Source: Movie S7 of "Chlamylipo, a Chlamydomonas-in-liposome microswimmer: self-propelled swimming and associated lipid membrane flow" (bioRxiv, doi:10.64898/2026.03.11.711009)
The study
The authors seal single living algae inside giant lipid vesicles ("chlamylipos") and use high-speed imaging to study vesicle movement, membrane shape, and the fluid and membrane around the cell.

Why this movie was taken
Tiny fluorescent beads were enclosed with the alga as tracers of the internal fluid. Only beads within about 1 µm of the focal plane are followed. The swimmer rotates about its long axis, so side views alternate between two orientations; this clip is the flagellar-plane view (the plane containing the two flagella), paired with a median-plane clip, Movie S6. Right: whole field with a red box; left: the boxed area enlarged. Greyscale is the camera image; coloured lines and dark dots are added bead tracks. Recorded at 600 fps, played at 1/100 speed; 40 frames, about 67 ms if each is one camera frame. No clock, scale bar or labels are visible. The strain and the track colour code are not stated for this clip.

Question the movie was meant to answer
How, if at all, do beads in the internal fluid move in this view, and in which directions?

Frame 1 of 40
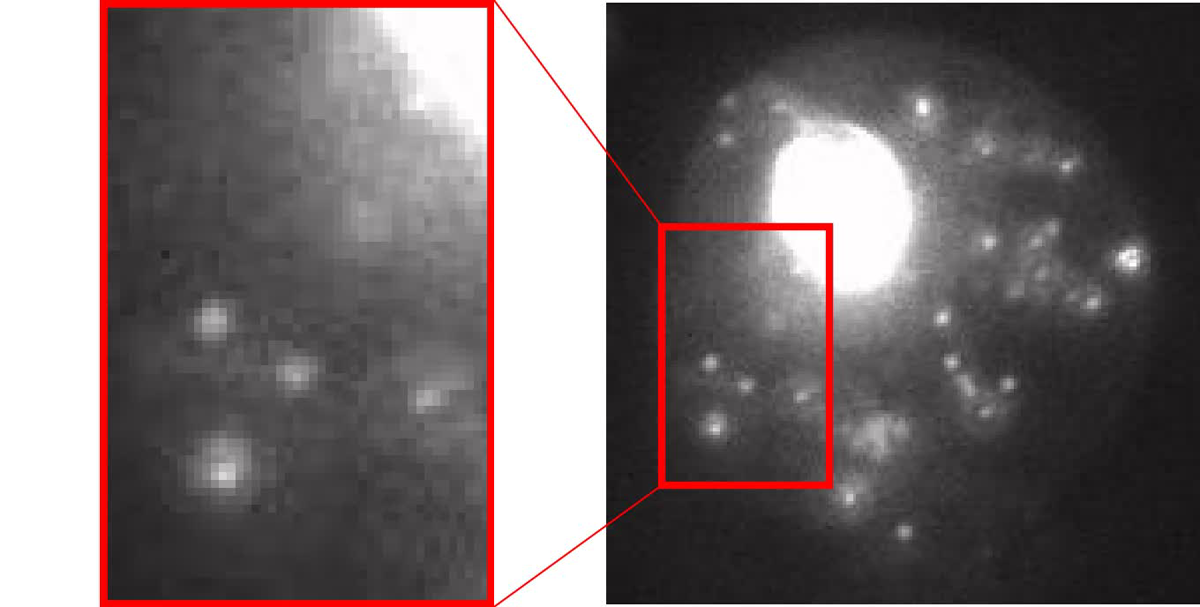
A single Chlamydomonas cell is sealed with fluid and tracer beads inside a lipid vesicle, seen here as a faint round glow roughly three cell lengths across. The cell normally swims by a breaststroke of two anterior flagella, at about 50 beats per second in free-swimming cells. At this scale viscosity dominates, so fluid moves only while something pushes it, and a net drift arises because the power and recovery strokes differ. The closed membrane forces any flow to turn back on itself, and since lipid bilayers are fluid, the membrane may also be dragged along. The beads should report this in the plane containing both flagella. If the beat is near its usual rate, the clip spans only about three beats, so beads could show both back-and-forth motion within each beat and slower net transport.

At this moment the cell body sits off-centre, close to one side of the vesicle, and is saturated, probably by chlorophyll autofluorescence. The flagella cannot be made out. The near membrane is probably the cell's front: a companion one-second recording of this same vesicle shows it travelling that way, and in another chlamylipo with visible flagella the off-centre cell pushes the vesicle flagella-first. Beads are scattered through the wider space on the far side, some sharp and others out of focus, and several lie in the enlarged region beside the cell. One frame cannot show whether the fluid is moving.

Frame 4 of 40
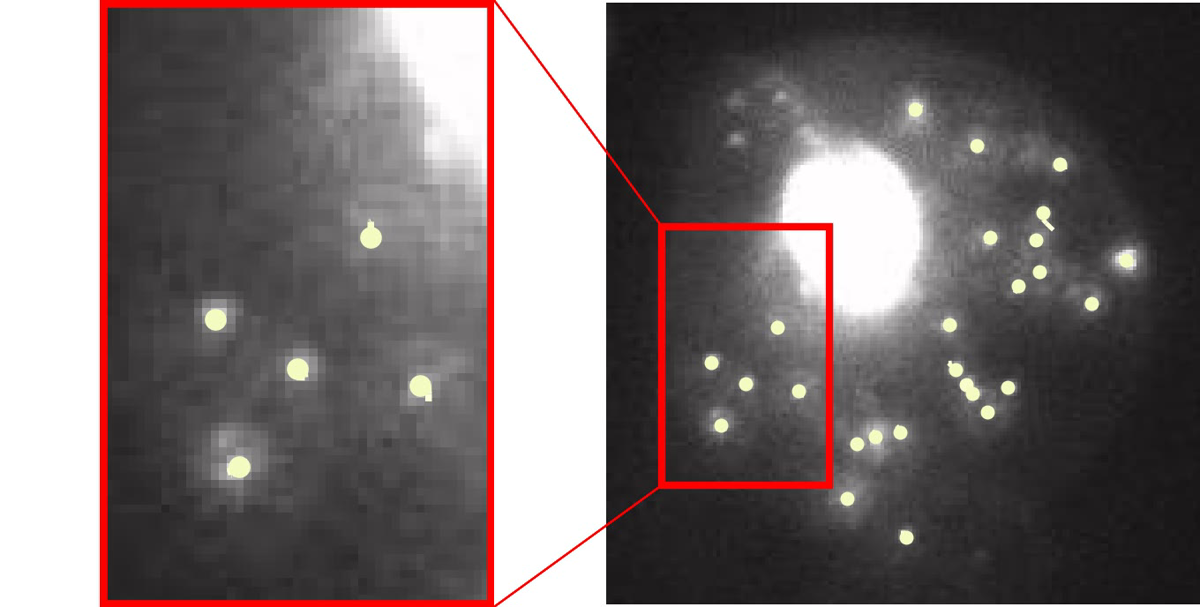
The alga is moving away from the nearby membrane into the wider fluid space. Its body barely moves in the first frame step, then shifts about a sixth of its length over the next two, roughly 3 ms at the recording rate. A move this fast suggests one phase of the flagellar beat. If the near membrane is the front, as the companion recordings suggest, this is the backward slip of a recovery stroke rather than a power stroke, but the flagella stay invisible here.

The beads, now marked by the tracking, move much less than the body. A few just beyond its wider-space end shift slightly in its direction of travel, as expected if fluid is pushed ahead of it. One bead at its flank leaves a short trail pointing partly the opposite way, which could be the return flow a closed vesicle requires. Most other shifts are tiny, and one marker sits beside its bead rather than on it, so a circulation pattern is not yet established.

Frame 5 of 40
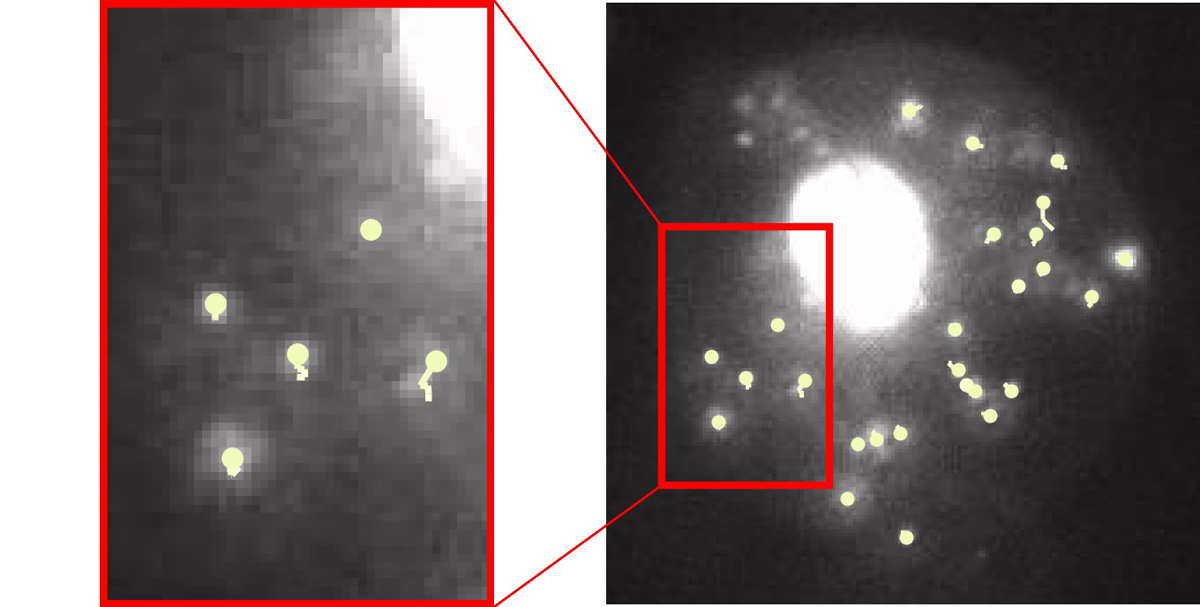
The alga is still slipping away from the near membrane, and fluid around it now moves as a loop. Its body shifts about another tenth of its length in one frame step, faster than before. Beads on both flanks move the opposite way, toward the near membrane, including most of those in the enlarged region. Beads between the body and the near membrane, some of them untracked, slide inward toward the space being vacated, while several beyond the wider-space end on one side move forward and outward with it. Those farthest off hardly move.

This is the return flow that was only hinted at earlier: in a sealed vesicle, fluid displaced by the moving body must come back around its sides and fill in behind it. Body displacement alone could do this. If the near membrane is the front, flagella reaching forward in recovery could add to the flank flow, but they remain unresolved. One enlarged marker has drifted off its bead, so its longer trail is unreliable, and lasting transport cannot yet be judged.

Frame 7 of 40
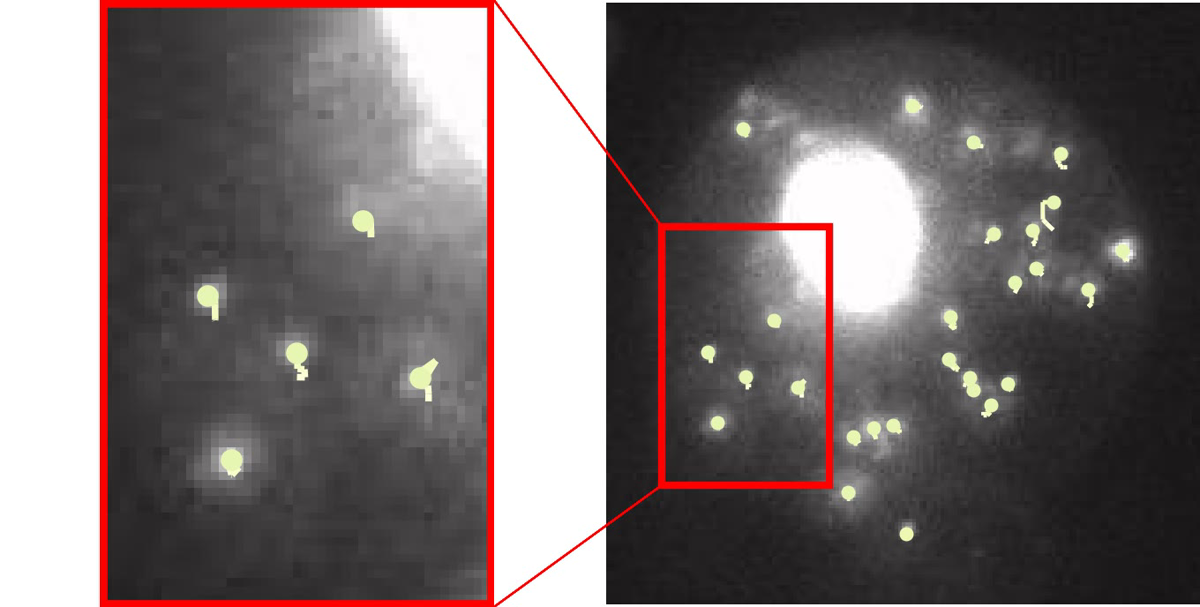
The alga has switched direction within its beat: its slip stalls for one frame, then its body jumps toward the nearby membrane by about a tenth of its length. A stop and reversal in about 3 ms fits viscous swimming, where the body cannot coast and responds at once to a change in flagellar force.

While the body turns, many beads alongside and on its wider-space side drift toward the near membrane, so flagella, or motion of the vesicle itself, may be driving fluid. As the body moves, beads close to its wider-space end follow it, as expected when fluid fills the space it vacates, whereas several at the flank and farther away stop or turn slightly back.

This is probably the start of a power stroke. In another chlamylipo whose flagella are visible, the body jumps toward its near, leading membrane just after the flagella have stretched toward it and begin to sweep back. No flagellum is visible here to confirm it. The enlarged marker's hooked trail mostly records its return to its bead.

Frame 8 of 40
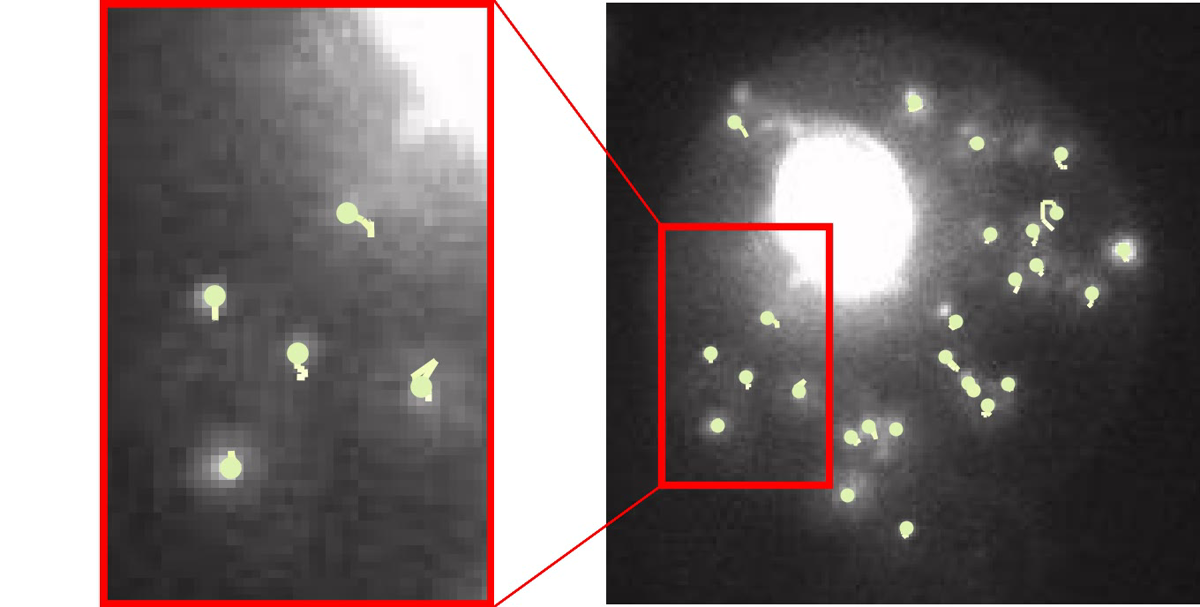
The alga keeps moving toward the nearby membrane, covering about an eighth of its length in one frame step, so the reversal is a sustained phase of motion lasting at least two frames (about 3 ms), not a one-frame jolt. If that membrane is the front, this is the power stroke at full speed, slightly faster than the earlier slip. The fluid is now starting to turn around with the body. A bead between the body and the near membrane and an unmarked glow beside it both shift outward ahead of the cell, while a sharp bead behind its wider-space end slides into the space being vacated. In the enlarged flank region, two beads step the opposite way, toward the wider space, while their neighbours barely move. This resembles the earlier return loop run backward, though it is weaker and patchier, with mixed motion on the other flank.

Two bright patches at the body edge travel with the cell; they may be attached beads, free beads in the fluid clinging to it, or parts of flagella. The marker behind the cell has left its bead, so its apparent backward step is not flow.

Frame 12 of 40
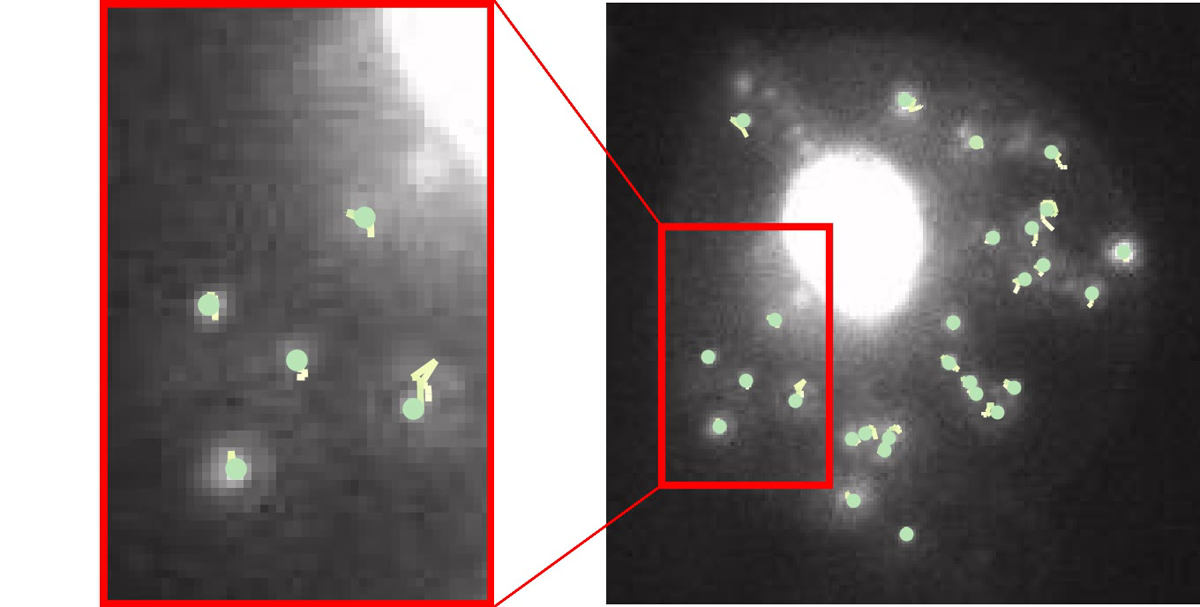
The alga completes its move toward the near membrane and starts a second slip into the wider space, so the to-and-fro motion repeats, as expected from a cyclic flagellar beat. The forward motion slows to about a twentieth of a body length in one more frame step, then the body turns and slips back by growing steps, about a fifth of its length over three. The two turns toward the wider space lie about eight frames (13 ms) apart, roughly 75–80 per second, faster than I assumed, so the clip may hold about five cycles.

The nearby fluid follows. Two beads between the body and the near membrane close in on the vacated space from either side, mainly in the last step, while several beyond the wider-space end shift outward with the body. Flank beads are less coherent: one in the enlargement edges toward the cell and its neighbours barely respond, so a full return loop is not yet visible.

The bright patch on the cell's flank reverses with the body, which fits either an attached bead or a free one carried in the fluid closest to the cell.

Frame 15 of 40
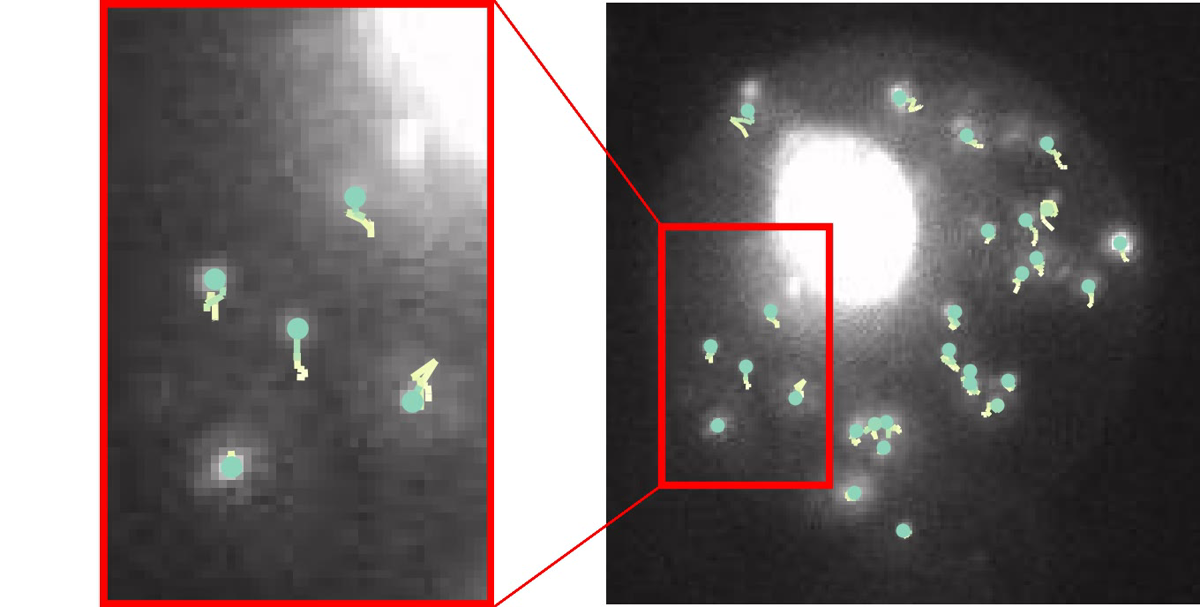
The alga finishes its second slip and turns back toward the near membrane, so the cycle has now repeated from one wider-space turning point to the next. Its body slips about a twelfth of its length in the first frame step, then moves forward by about a sixteenth and next by about an eighth. This turn comes seven or eight frames after the first slip ended, which supports a beat of roughly 75–85 per second. The forward step is faster than any slip step so far, as a power stroke should be.

The flank fluid does not simply reverse with the body. In the enlargement, the middle and outer beads already drift toward the near membrane while the body is still slipping, and keep going as it moves forward, now joined by the bead nearest the cell. Trails on the opposite flank lengthen the same way. Return flow during the slip and drag by the advancing body could add up to this drift, though motion of the whole vesicle may contribute. The bead just beyond the cell's wider-space end instead goes out and back with it.

This weakens my suggestion at frame 8 that the return loop simply runs backward.

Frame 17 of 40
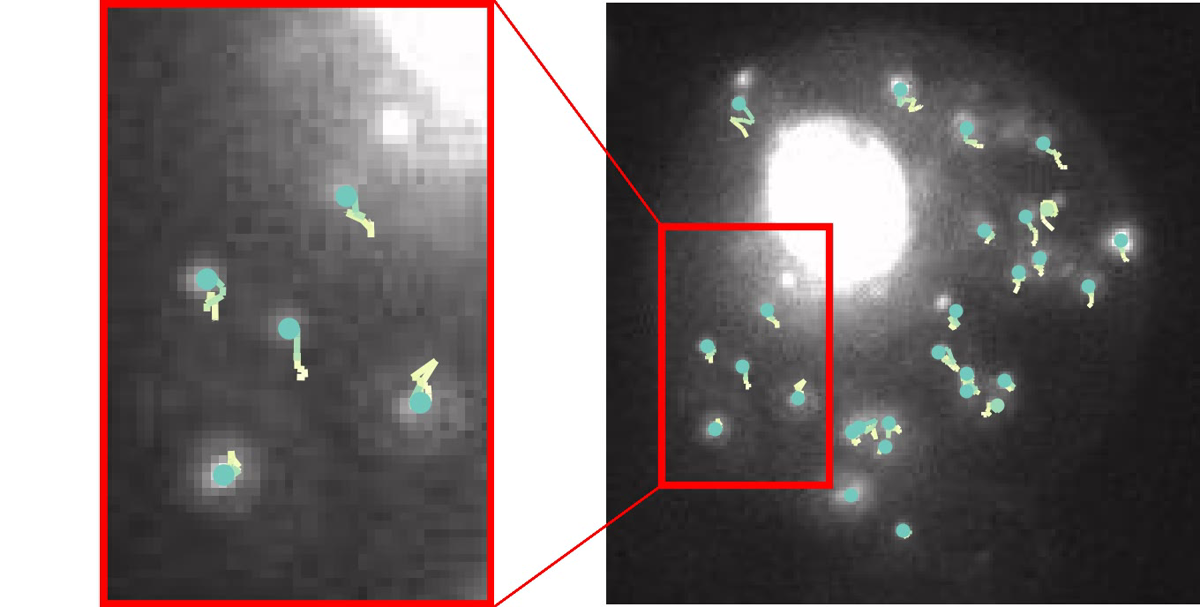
The alga is near the end of its second forward push. Its body moves toward the near membrane by about a tenth of its length, then only about a fiftieth. This slowing comes about eight frames after the first push slowed, which fits the estimated beat rate.

Fluid close to the cell follows almost at once. Beads between the body and near membrane move outward with it, while a bead behind the wider-space end slides into its wake, leaving its marker behind. In the enlargement, the three beads nearest the flank stop drifting toward the near membrane and shift sideways, and the lowest steps toward the wider space. This revives a partial reversed return loop, but these steps are near the smallest the tracking can resolve, and many distant beads shift slightly the same sideways direction, so whole-vesicle motion probably contributes.

The bright patch on the flank now separates from the body, so it is probably a free bead carried by nearby fluid.

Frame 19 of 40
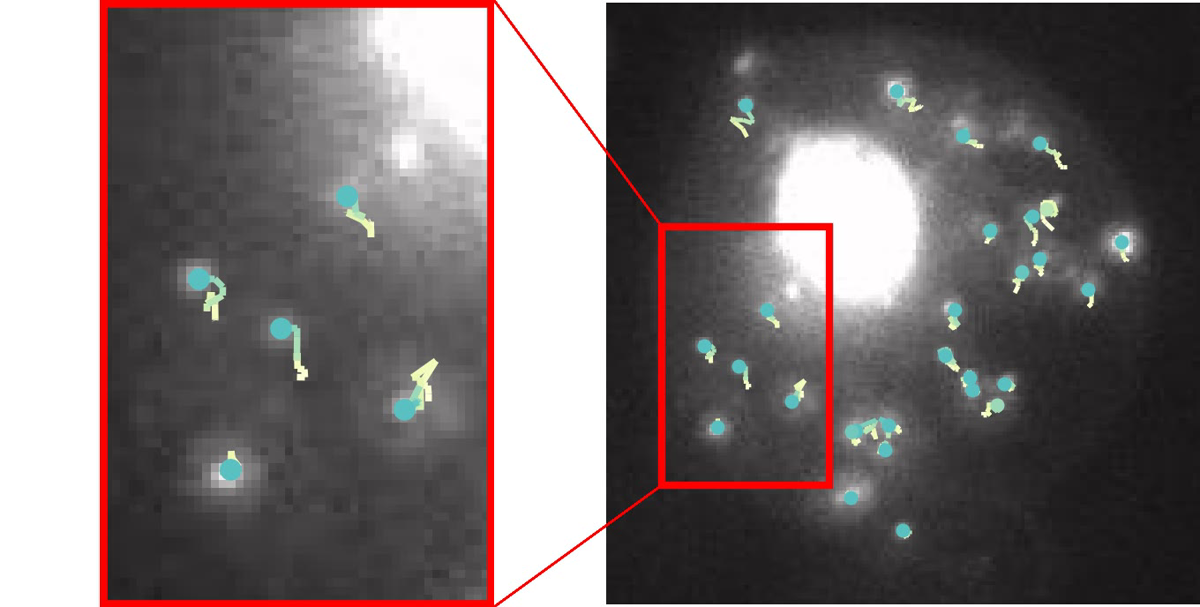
The alga starts its third slip into the wider space, about eight frames after the second began, so the regular cycle continues at roughly 75–80 per second. Its body moves back about a twentieth of its length, then slightly more, with no pause as it turns.

The fluid parts around it. A bead beyond the wider-space end moves out with it, while beads on the two flanks move away from the cell in opposite directions, including three in the enlargement. Moving the whole vesicle would shift both flanks the same way, so this part of the flow is probably driven by the body or the unseen flagella. The bright patch at the flank follows at about three-fifths of the body's speed, supporting a free bead dragged in nearby fluid.

A full return loop has not formed: one bead near the membrane slides toward the vacated space, but an unmarked glow there moves outward against the body and dims, perhaps carried out of focus. A flagellum reaching forward in recovery could push it. Distant beads barely move.

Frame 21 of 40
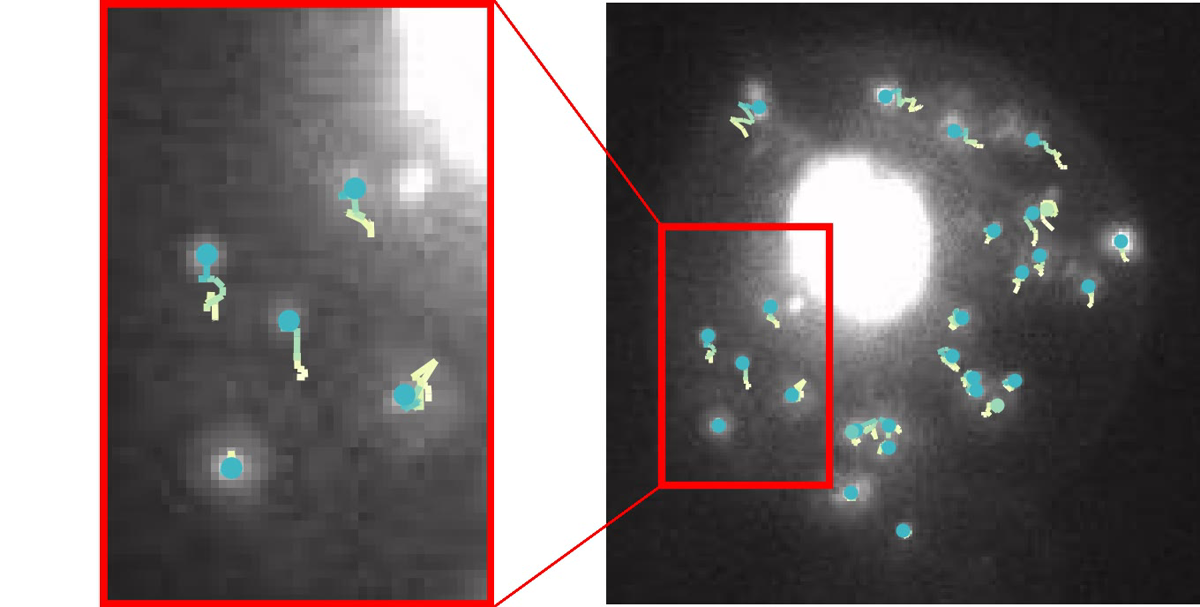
The alga's third slip peaks and then slows: its body moves back roughly a ninth of its length in one frame step, then less than half that. A return loop, still missing at frame 19, now forms around it. A bead by the wider-space end on the flank opposite the enlargement moves forward and outward, and several beads between the body and the near membrane slide inward toward the vacated space. In the enlargement, the upper beads step toward the near membrane, mainly in the second step. This counterflow late in the slip matches frame 15, so it seems to recur with each cycle. Distant beads shift slightly the same way, so vesicle motion may add to it.

The glow near the membrane streaks, then jumps inward toward the vacated space, so its dimming at frame 19 was temporary. It outruns the slowing body in the second step, which body displacement alone would not readily explain. The timing would suit flagella that have reached the front membrane in recovery and begin to sweep back, as seen in another chlamylipo, but none is visible here.

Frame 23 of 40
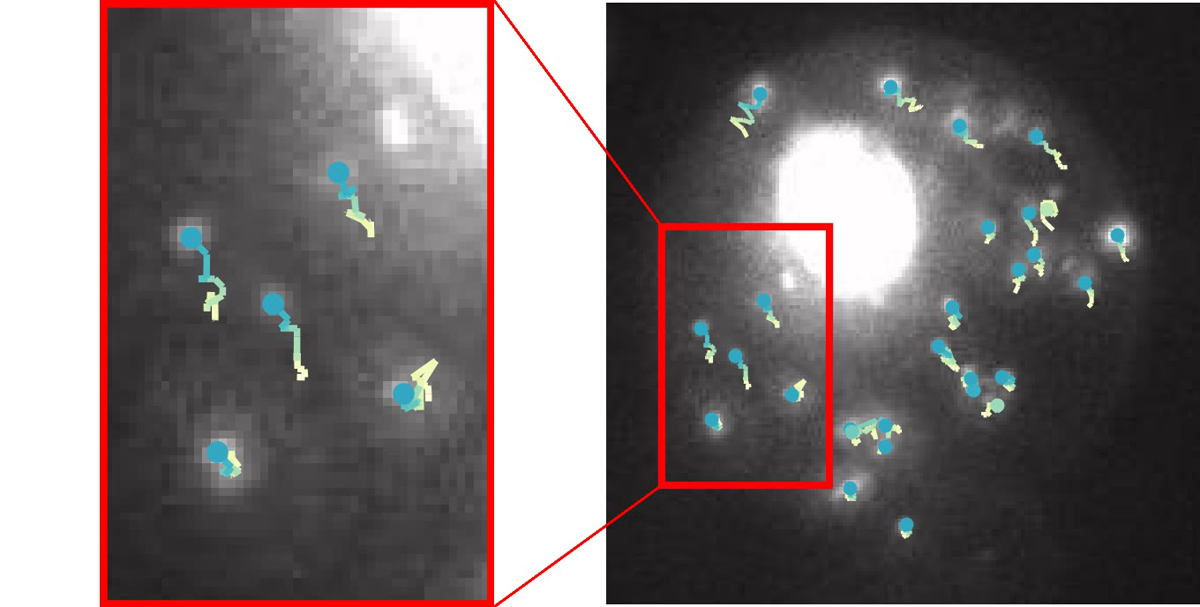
The alga has begun its third push toward the near membrane, about eight frames after the second began, so the rhythm holds. Its body moves roughly a sixteenth of its length in the first frame step and an eighth in the next.

Fluid close to the cell is dragged along. The bright patch at its flank moves at about three-quarters of the body's speed, beads behind its wider-space end slide into its wake, and several between it and the near membrane are pushed outward and aside. In the enlargement, the bead nearest the cell first slips the other way, then follows, while the middle and outer beads drift toward the near membrane throughout, adding to their drift late in the slip.

This supports frame 15's cumulative flank drift and weakens the reversed return loop revived at frame 17. Because nearly all beads, even distant ones, gain some motion toward that side, the vesicle probably shifts too, or the return flow runs outside the focal plane. Unequal directions around the cell show that a whole-vesicle shift cannot explain everything. Lasting circulation relative to the vesicle remains unproven.

